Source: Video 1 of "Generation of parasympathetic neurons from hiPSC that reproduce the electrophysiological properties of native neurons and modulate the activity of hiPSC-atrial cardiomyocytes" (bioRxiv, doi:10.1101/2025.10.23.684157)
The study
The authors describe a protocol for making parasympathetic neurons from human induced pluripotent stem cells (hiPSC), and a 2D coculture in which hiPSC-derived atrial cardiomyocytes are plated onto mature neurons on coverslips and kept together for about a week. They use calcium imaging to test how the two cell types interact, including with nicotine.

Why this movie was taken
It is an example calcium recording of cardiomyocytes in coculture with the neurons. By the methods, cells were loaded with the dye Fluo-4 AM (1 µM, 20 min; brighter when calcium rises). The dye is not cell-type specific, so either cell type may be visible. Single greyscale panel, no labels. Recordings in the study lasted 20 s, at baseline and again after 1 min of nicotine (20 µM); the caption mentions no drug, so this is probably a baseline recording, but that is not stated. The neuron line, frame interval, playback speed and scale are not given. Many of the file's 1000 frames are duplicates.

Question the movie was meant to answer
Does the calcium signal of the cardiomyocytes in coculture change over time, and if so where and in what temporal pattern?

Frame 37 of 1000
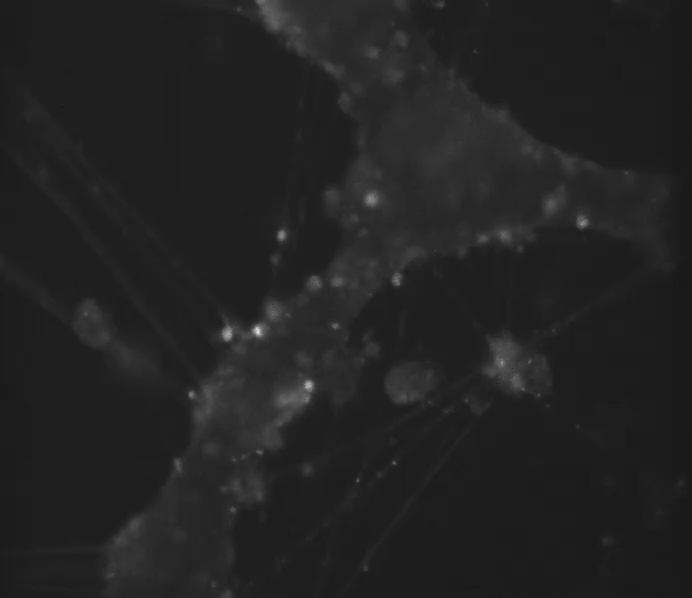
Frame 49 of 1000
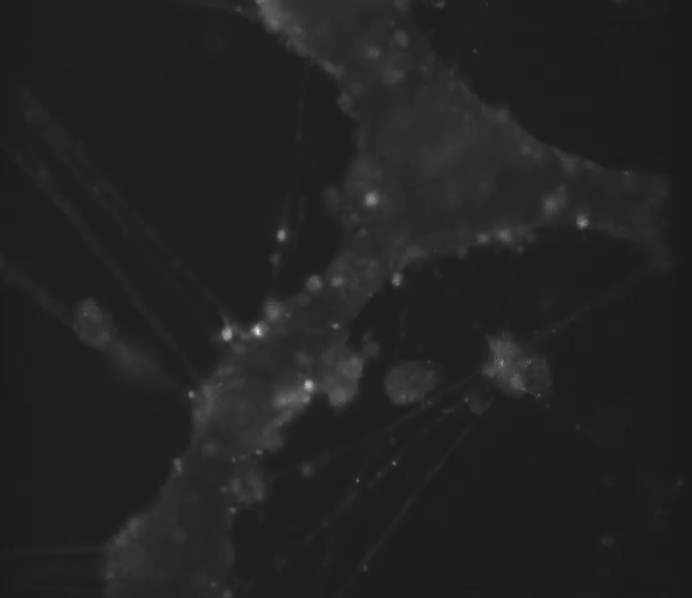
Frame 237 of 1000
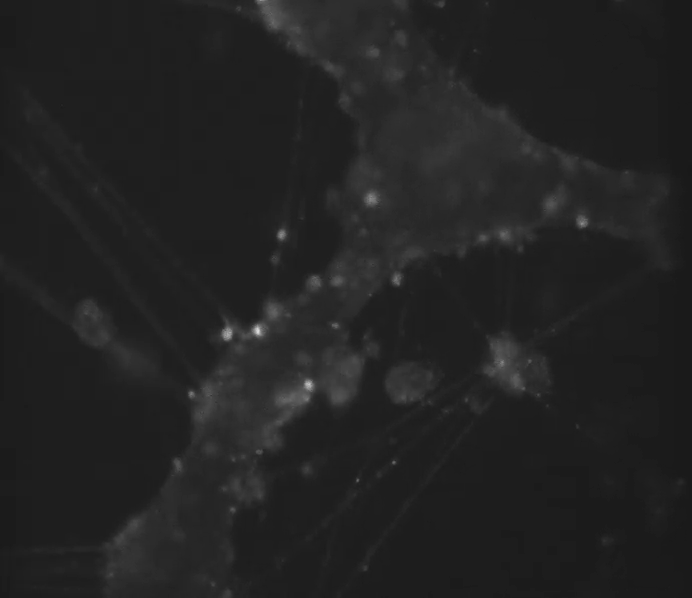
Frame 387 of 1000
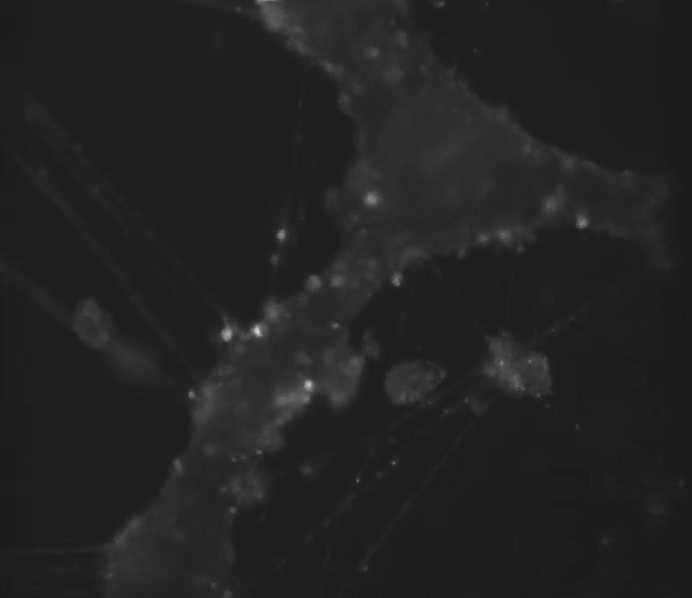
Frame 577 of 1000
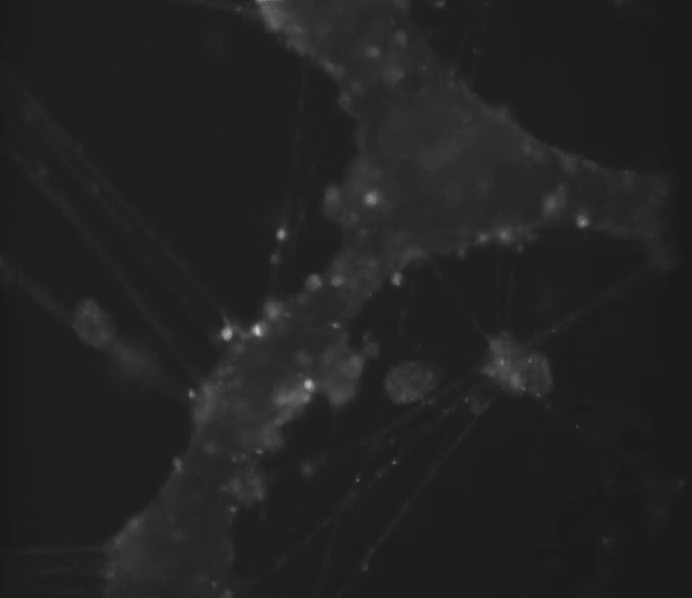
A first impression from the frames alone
The two touching halves of one cluster fire in a persistent 2:3 pattern. The inner half fires about twice for every three beats of the outer half. Every second inner beat falls within about six frames of an outer beat, and the others fall near the middle of an outer cycle. Both halves are bright together in frames 314, 685 and 884, while the inner half fires mid-cycle near the start and near the end. The pattern is held for about fifteen outer intervals, whereas the lobe and second site visibly drift apart. This would fit weak gap-junction or electrotonic coupling with 2:3 entrainment, or partial conduction block at a junction, but two free periods of about 94 and 62 frames could give nearly the same ratio by chance.

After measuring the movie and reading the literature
Touching cells beat 2:3, but locking is unproven
Two neighbouring patches in one small cell cluster pulse about two times for every three, but with only eleven slow beats in one recording, two independent rhythms could produce the same pattern, so a link between them is not shown.

The test that would settle this, a recording of minutes with an uncoupler, pacing and staining, cannot be run on a single short movie. What can be said rests on one cluster, 11 inner and 16 outer beats.

The cluster does hold two calcium oscillators side by side. Maps triggered on each beat give separate footprints, and 6 of 11 inner beats occur between outer beats, so bleed or compression cannot create them.

The first reader's numbers are correct. Outer beats come every 62.4 frames (SD 1.5), inner beats every 93.8 (SD 6.2), a ratio of 1.503 ± 0.033. Five of 11 inner beats, every second one, start within six frames of an outer beat; the other six fall at phases 0.39-0.66.

Are the two locked? Against: the coincident lag slides from +5.7 to about 0, 2:3 locking has p = 0.06-0.14 against free-running rhythms, successive inner intervals show no significant correction, and outer intervals do not change when an inner beat intervenes. The inner core gives no consistent calcium response to outer beats, though one of five exceeds the null scatter.

For: the reader's exact pattern arises in only 0.8-2.6% of free simulations, but it was defined after looking. Of six site pairs only the touching one is clustered; some pair is in 17% of uncoupled simulations. Loose locking explains the strength 1.7-4.7 times better than free running. An early inner beat at frame 581 is followed by the longest interval, which restores the pattern, but this is one event.

The tests see tight locking: parts of one patch lock with sub-frame scatter and simulated 2:3 locking is found in at least 96% of runs up to four frames of jitter. Power falls to 45% at six frames, and the phase-dependence test, p = 0.32, detects coupling in only 8-42% of runs, so its null result says little.

The inner patch has the smallest and slowest transient of the six sites and lies where neurites converge. Whether it is a cardiomyocyte or a neuron is untested.

The paper counts peaks per region and I found no comparison between neighbours. Its nearest relative is intermittent entrainment versus drift in grafted heart tissue; N:M locking in paced hiPSC-cardiomyocyte spheroids is also known. I conclude that the pattern is real, most probably chance (about 65%), with loose coupling a live alternative (about 28%). A record of 44-88 inner beats would lower the chance 95% limit from 0.76 to 0.41-0.30.

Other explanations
1. Weak coupling (electrotonic, field or mechanical) with loose 2:3 entrainment, about 28%. For: mean ratio 1.503, 5 of 11 beats coincident in strict alternation, likelihood ratio 1.7-4.7, apparent correction after frame 581. Against: drifting lag, p = 0.06-0.14 for locking, no change in outer intervals, no consistent outer-timed calcium response. The cause of any coupling is untested.
2. Partial conduction block from outer to inner, about 4%. Against: 6 of 11 inner beats start 24-40 frames after an outer onset, a spread of 16 frames; the coincident delays shrink towards zero.
3. Neuron-to-cardiomyocyte drive, about 3%. The inner area has a smaller (dF/F about 0.32 against 1.08, with camera offset assumed at 20) and slower transient (half-decay 19 against 11 frames) and lies where neurites converge. Identity is unstained and timing gives no evidence of drive.
4. Optical bleed or codec artefact as the source of inner beats: excluded by 6 of 11 mid-cycle beats and by separate footprints. Bleed may add about 1 grey level to coincident inner beats.

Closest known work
Nearest: PMC12477673 (opened, passages). hiPSC-CM engineered tissues in rabbit heart show intermittent entrainment, including 2:1, by Rayleigh test; non-entrained traces show slow or fast drift of delay. Same: two cardiac oscillators and calcium timing, and a slow drift like the lag drift here. Differs: graft and host, longer records.
PMC12900431 (opened, passages): hiPSC-CM spheroids paired with optogenetic HEK spheroids, N:M locking. Differs: imposed pacing.
PMC4710702 (opened, passages): regional calcium synchronisation or its absence within hiPSC-CM clusters; no ratio between touching areas in the passages read.
PMC8178324 (opened, passages): interval statistics of single cells and synchronised clusters.
PMC5684290 (abstract only): model in which coupled cells follow the more stable rhythm.
Left as new: one possible 2:3 pattern between two touching spontaneous areas in a neuron-cardiomyocyte coculture, with locking unproven.

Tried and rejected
Locking at n = 1-4 for 12 directed pairs: low p values for inner in outer n = 4 (0.009), lobe in top n = 2 (0.035), outer in lobe n = 2 (0.047) are expected from 48 tests; the smallest is 0.009 or less in 37% of uncoupled simulations. Inner-interval phase dependence dropped as evidence because its power is 8-42%. Interval alternation (95.1 after coincident against 92.6 after mid-cycle beats) is small beside the 6.2 frame scatter. Leaving out the frame-581 beat raises the locking value to 0.84, but dropping it is cherry-picking. Small inner bumps at outer beats are inconsistent in the inner core. A strip at x 506-514, y 368-376 flashes with outer and belongs to it. Searches found no report of two touching halves of one cluster at 2:3, but only open papers were searched.

